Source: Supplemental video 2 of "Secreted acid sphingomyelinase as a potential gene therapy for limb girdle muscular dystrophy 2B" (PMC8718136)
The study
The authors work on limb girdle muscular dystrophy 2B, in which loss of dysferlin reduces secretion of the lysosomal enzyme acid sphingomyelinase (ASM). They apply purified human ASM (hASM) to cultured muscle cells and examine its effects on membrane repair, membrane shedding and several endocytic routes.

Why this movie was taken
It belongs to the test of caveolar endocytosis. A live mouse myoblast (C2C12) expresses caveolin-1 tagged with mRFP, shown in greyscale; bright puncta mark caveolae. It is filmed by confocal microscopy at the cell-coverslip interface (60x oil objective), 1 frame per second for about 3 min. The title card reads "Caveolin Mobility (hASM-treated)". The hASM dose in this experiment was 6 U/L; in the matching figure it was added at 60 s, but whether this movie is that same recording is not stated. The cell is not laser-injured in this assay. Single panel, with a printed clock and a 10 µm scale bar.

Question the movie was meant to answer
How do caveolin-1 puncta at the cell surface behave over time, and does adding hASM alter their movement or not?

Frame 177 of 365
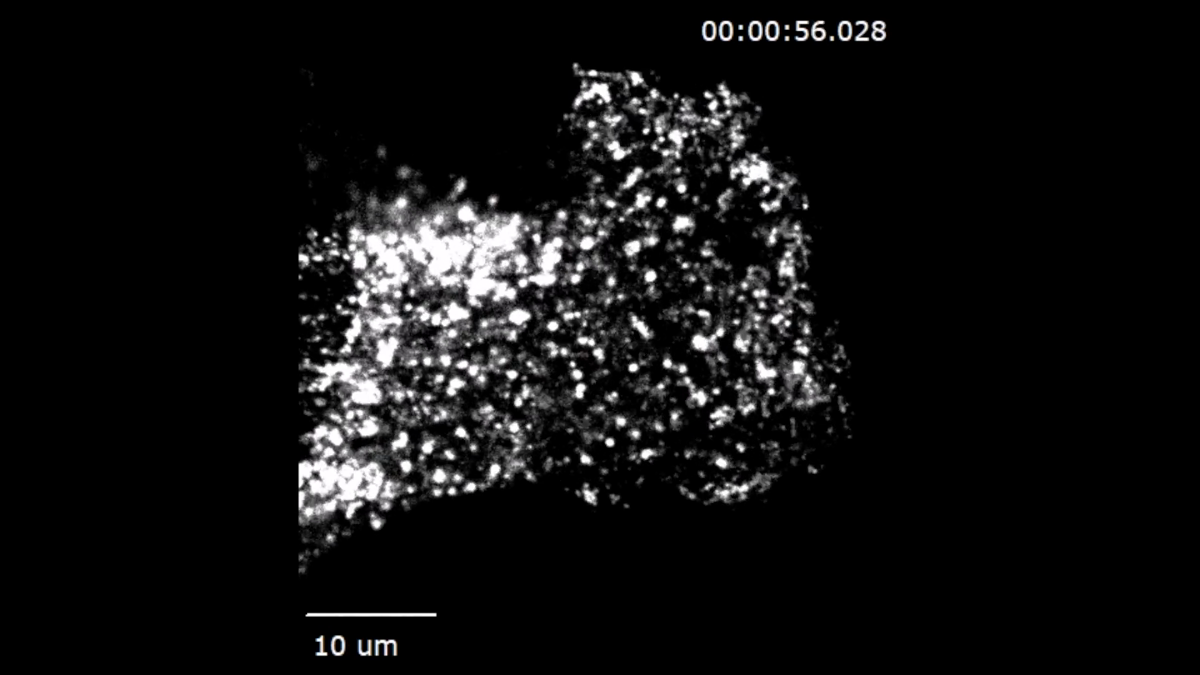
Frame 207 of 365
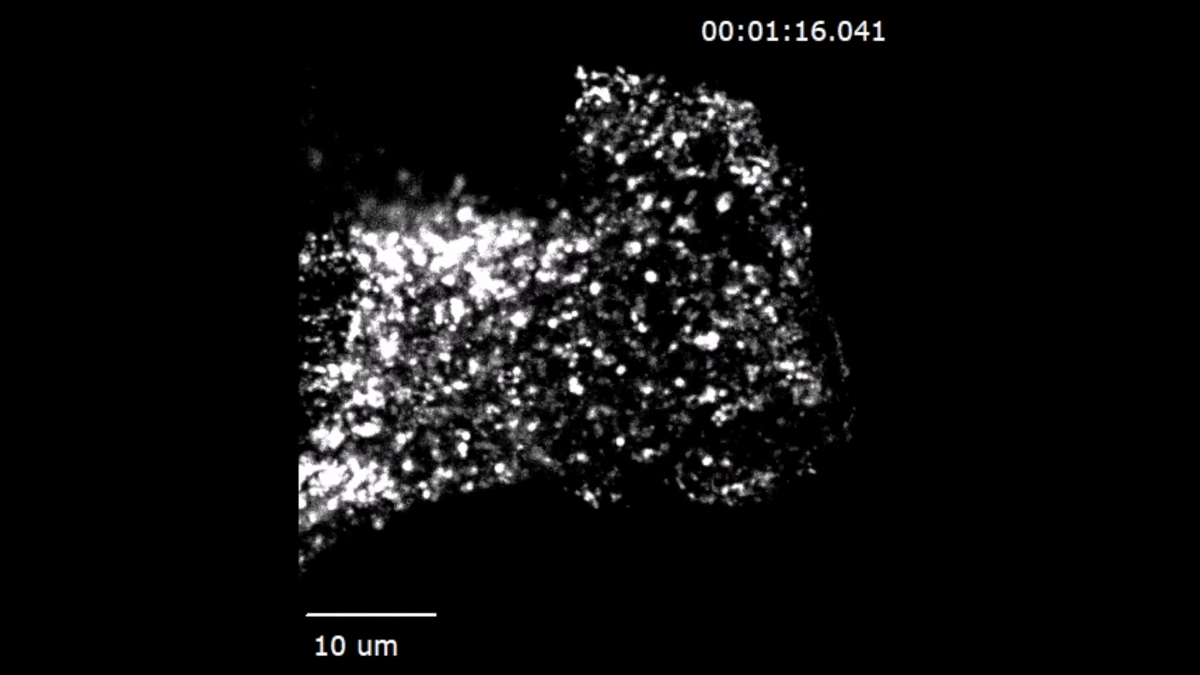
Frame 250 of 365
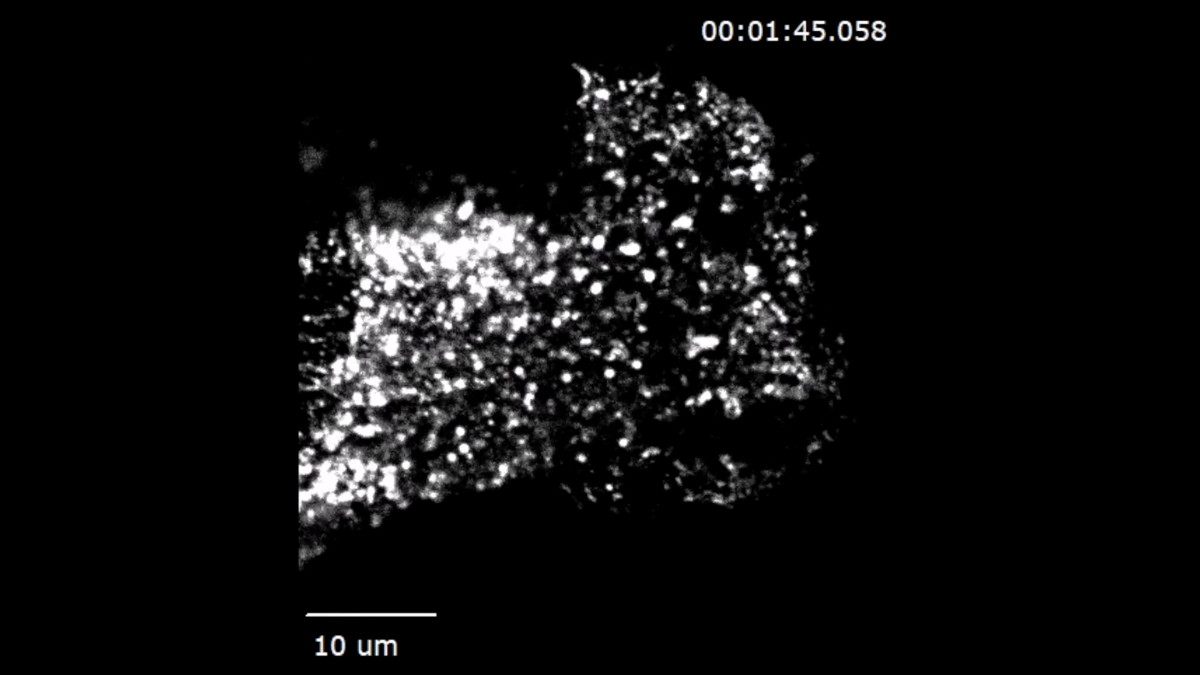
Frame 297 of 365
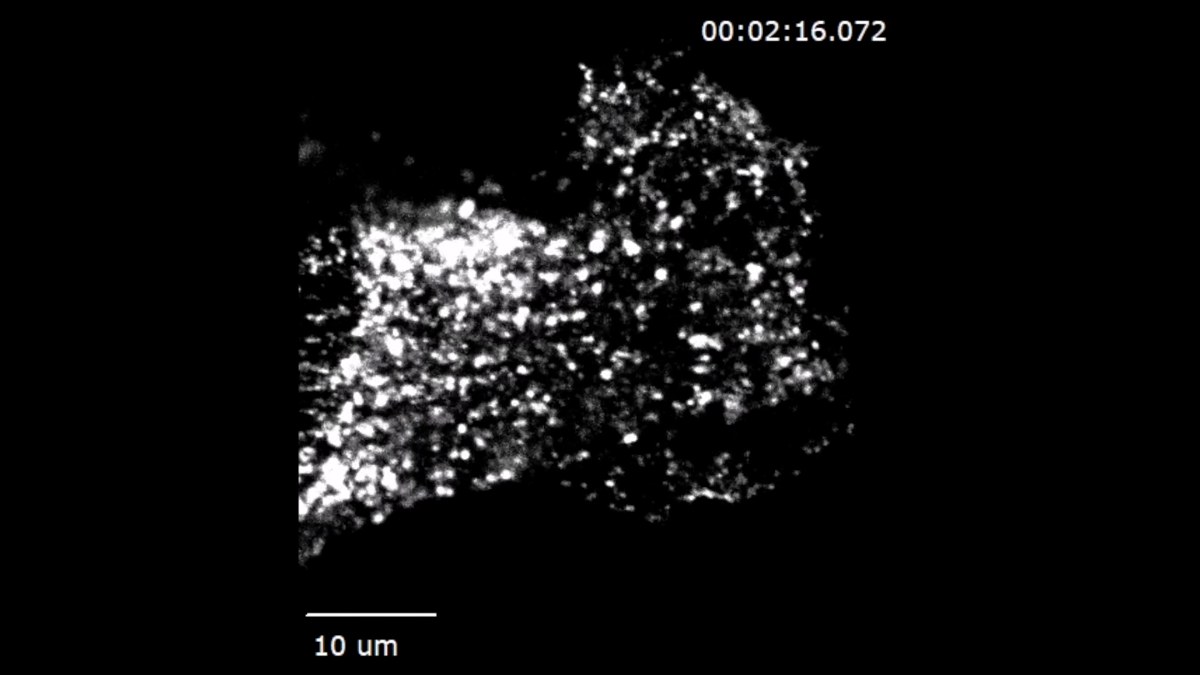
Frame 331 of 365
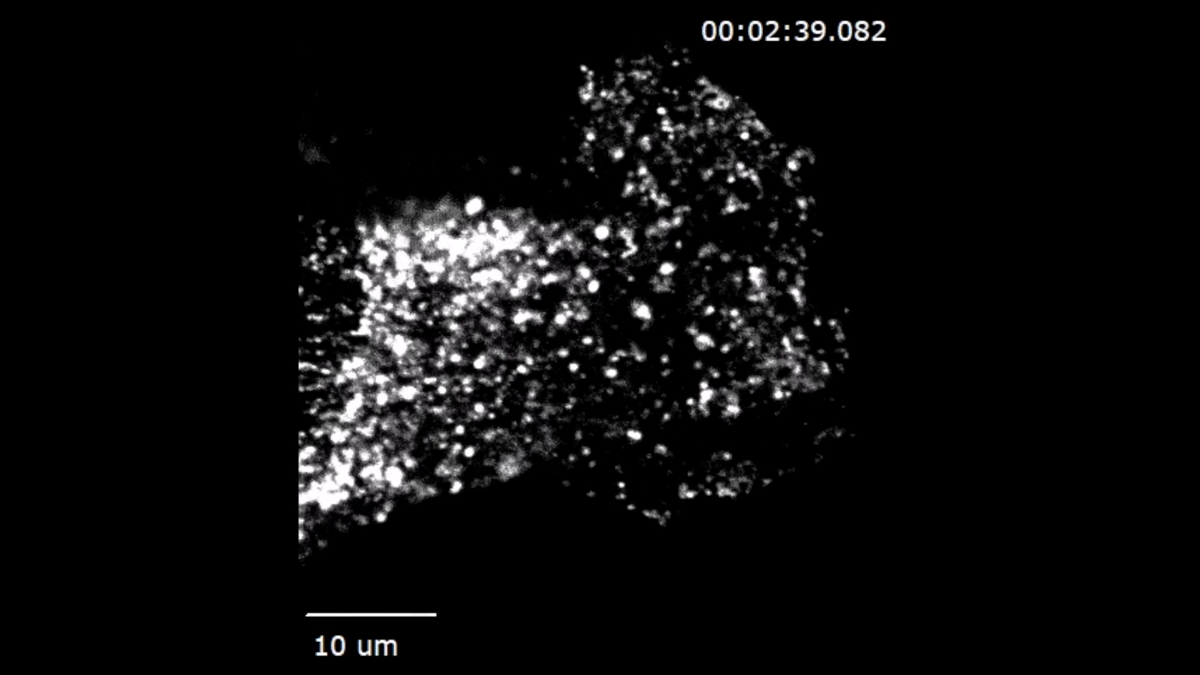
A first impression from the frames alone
A caveolin-poor band opens behind a caveolin-positive rim, with a sharp, punctum-lined inner border. The band starts to empty before the hASM cue, is almost clear by about 100 s and does not refill by 182 s, while puncta persist along the outer rim. From about 98 s its inner border becomes an abrupt oblique row of crowded puncta, which persists to the end. Uniform bleaching cannot produce this. Inference: local caveolar flattening under tension, membrane lifting from the glass, or an actin structure that excludes or sweeps caveolae. The crowded border makes sweeping worth testing alongside disassembly.

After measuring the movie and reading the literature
A strip near the cell edge loses caveolin
In one living mouse muscle precursor cell (1 of 2 caveolin movies), a strip about 2-3 micrometres wide just inside the edge dims from the start and loses nearly all of its visible caveolin spots by about 100 seconds while spots on both sides remain; the spots do not pile up at its border, and the movie cannot say whether the membrane lifted off the glass or the caveolin itself left.

Caveolae are small caveolin-coated pits, seen here as bright puncta on the underside of a mouse myoblast. The test that would decide the cause, a membrane marker with a z-stack or interference reflection, cannot be run on this movie; what follows establishes a local loss of signal in one cell and no more.

Near the lower margin of the spread end, a strip 2-3 um wide empties while puncta persist on both sides. Its brightness falls to 31% by 50-60 s and 2% by 100-110 s, without recovery; the whole cell keeps 71%. Detectable puncta fall from 0.71 to 0.06 per um2, mostly between 60 and 100 s, and new ones almost stop, while neighbouring densities stay nearly steady. When the same shape is slid over this cell, no other site falls below 0.197 at 100 s, against 0.032 at the strip. The display's black floor exaggerates the emptiness, but areas of equal starting brightness mostly keep more than half.

Dimming begins before the enzyme label (frames 183-197), but at 50-60 s the site is only barely the lowest (0.345 against 0.391). The distinctive clearing follows the label. hASM is not needed for the early dimming; a contribution from enzyme or fluid addition cannot be excluded.

The sharp border is real, but it is not a heap of swept puncta. It falls from 83.5 to 48.1, in step with the area above, and its brightest clusters are there from the start. Inward drift covers about half a micrometre, and 9% of tracked puncta end in the border. By the first reader's own test, sweeping as main cause fails.

That leaves out-of-plane membrane movement (about 40%) or true local loss of caveolin-1 (about 35%). Loss of puncta and haze together favours lifting; puncta narrowing rather than broadening goes against it. Clipping weakens both clues.

The count also speaks against wide claims. The untreated cell has no clear strip behind a rim, and milder loss at matched fading (0.149-0.228), but one edge area reaches 0.045 by the end. Patchy peripheral loss is not special to treatment; the early speed and sharp outline were seen in 1 of 2 cells.

The paper reports only a mobile fraction in which vanished puncta count as mobile, and its kymograph line appears to stop at the strip's border (by eye). The nearest known result is Cav1-poor protrusions in RPE1 cells; new here is only watching one strip empty.

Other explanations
1. Real local loss of caveolin-1 assemblies (flattening, disassembly or uptake) without replacement, about 35%. For: 84% of 43 band tracks end inside the band, appearances stop, no broadening. Against: no residual diffuse signal (clipped); rim spared. Needs a membrane marker and cavin-1; not run.
2. Actin-linked sweeping or exclusion, about 15%. For: inward drift about 4-6 nm/s in the band before 90 s and 5-7 nm/s in the rim; mean inward displacement 0.175 +/- 0.074 um; fine streaks across the area at 0-45 s (by eye). Against: drift gives about 0.4-0.6 um in 100 s for a strip 2-3 um wide; 9% of band tracks end in the border; the border loses. Sweeping as main cause came out against; static exclusion needs an actin channel, not available.
3. Bleaching plus display floor, about 10% as main cause, certainly a contributor. For: dimmer blocks lose more in both movies; the whole cell fades. Against: blocks of the same starting brightness (35-65) keep a median of 0.57-0.59 at 100 s; no other same-shape placement falls below 0.197.
4. Whole-field focus drift: against; rim retained better than strip, and sharpness rises rather than falls (0.32 to 0.46).
5. hASM effect: not needed for the early dimming (31% by 50-60 s), but the distinctive clearing and most loss of puncta follow the label. A contribution, or a disturbance from adding fluid, cannot be excluded: one cell, no vehicle addition.

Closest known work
Nearest: PMC11509677 (opened, passages): RPE1 caveolae about eightfold enriched at the rear over the front; lamellipodia-like protrusions rich in ARHGAP29 largely devoid of Cav1. Same: caveolin-poor peripheral zones. Left as new: a strip emptying within about 100 s between two caveolin-positive flanks, in one myoblast.
PMC8076160 (opened, passages): U2OS Cav1 vesicles near the periphery move inward with contractile arcs at 1 frame/s. Differs: mainly cytoplasmic vesicles; no cleared zone in the passages read.
PMC8800513 (opened, passages): hypo-osmotic shock lowers Cav1 vesicle number by 10% in 5 min. Differs: imposed shock, smaller loss.
PMC3776555 (opened, passages): sphingomyelinase or streptolysin O lowers Cav1 TIRF signal in HeLa within 30-60 s, read as caveolar endocytosis. Differs: fixed cells, cell-level; here dimming starts before enzyme, though most punctum loss follows it.
PMC5552771 (abstract only): flattened caveolae have lower caveolin-1 density under hypotonic tension.

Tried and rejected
Uniform bleaching (brightness-matched blocks; same-shape scan). Whole-field focus loss (sharpness). Simple retraction of the lower edge (but the right edge at y 400-440 does move inward late, 848 to 785, after the strip has opened). Sweeping into the border. Punctum-width test for defocus: came out against broadening, inconclusive because of clipping. A check returned no output and was rerun in a lighter form as a check. GPI-GFP movies not usable.

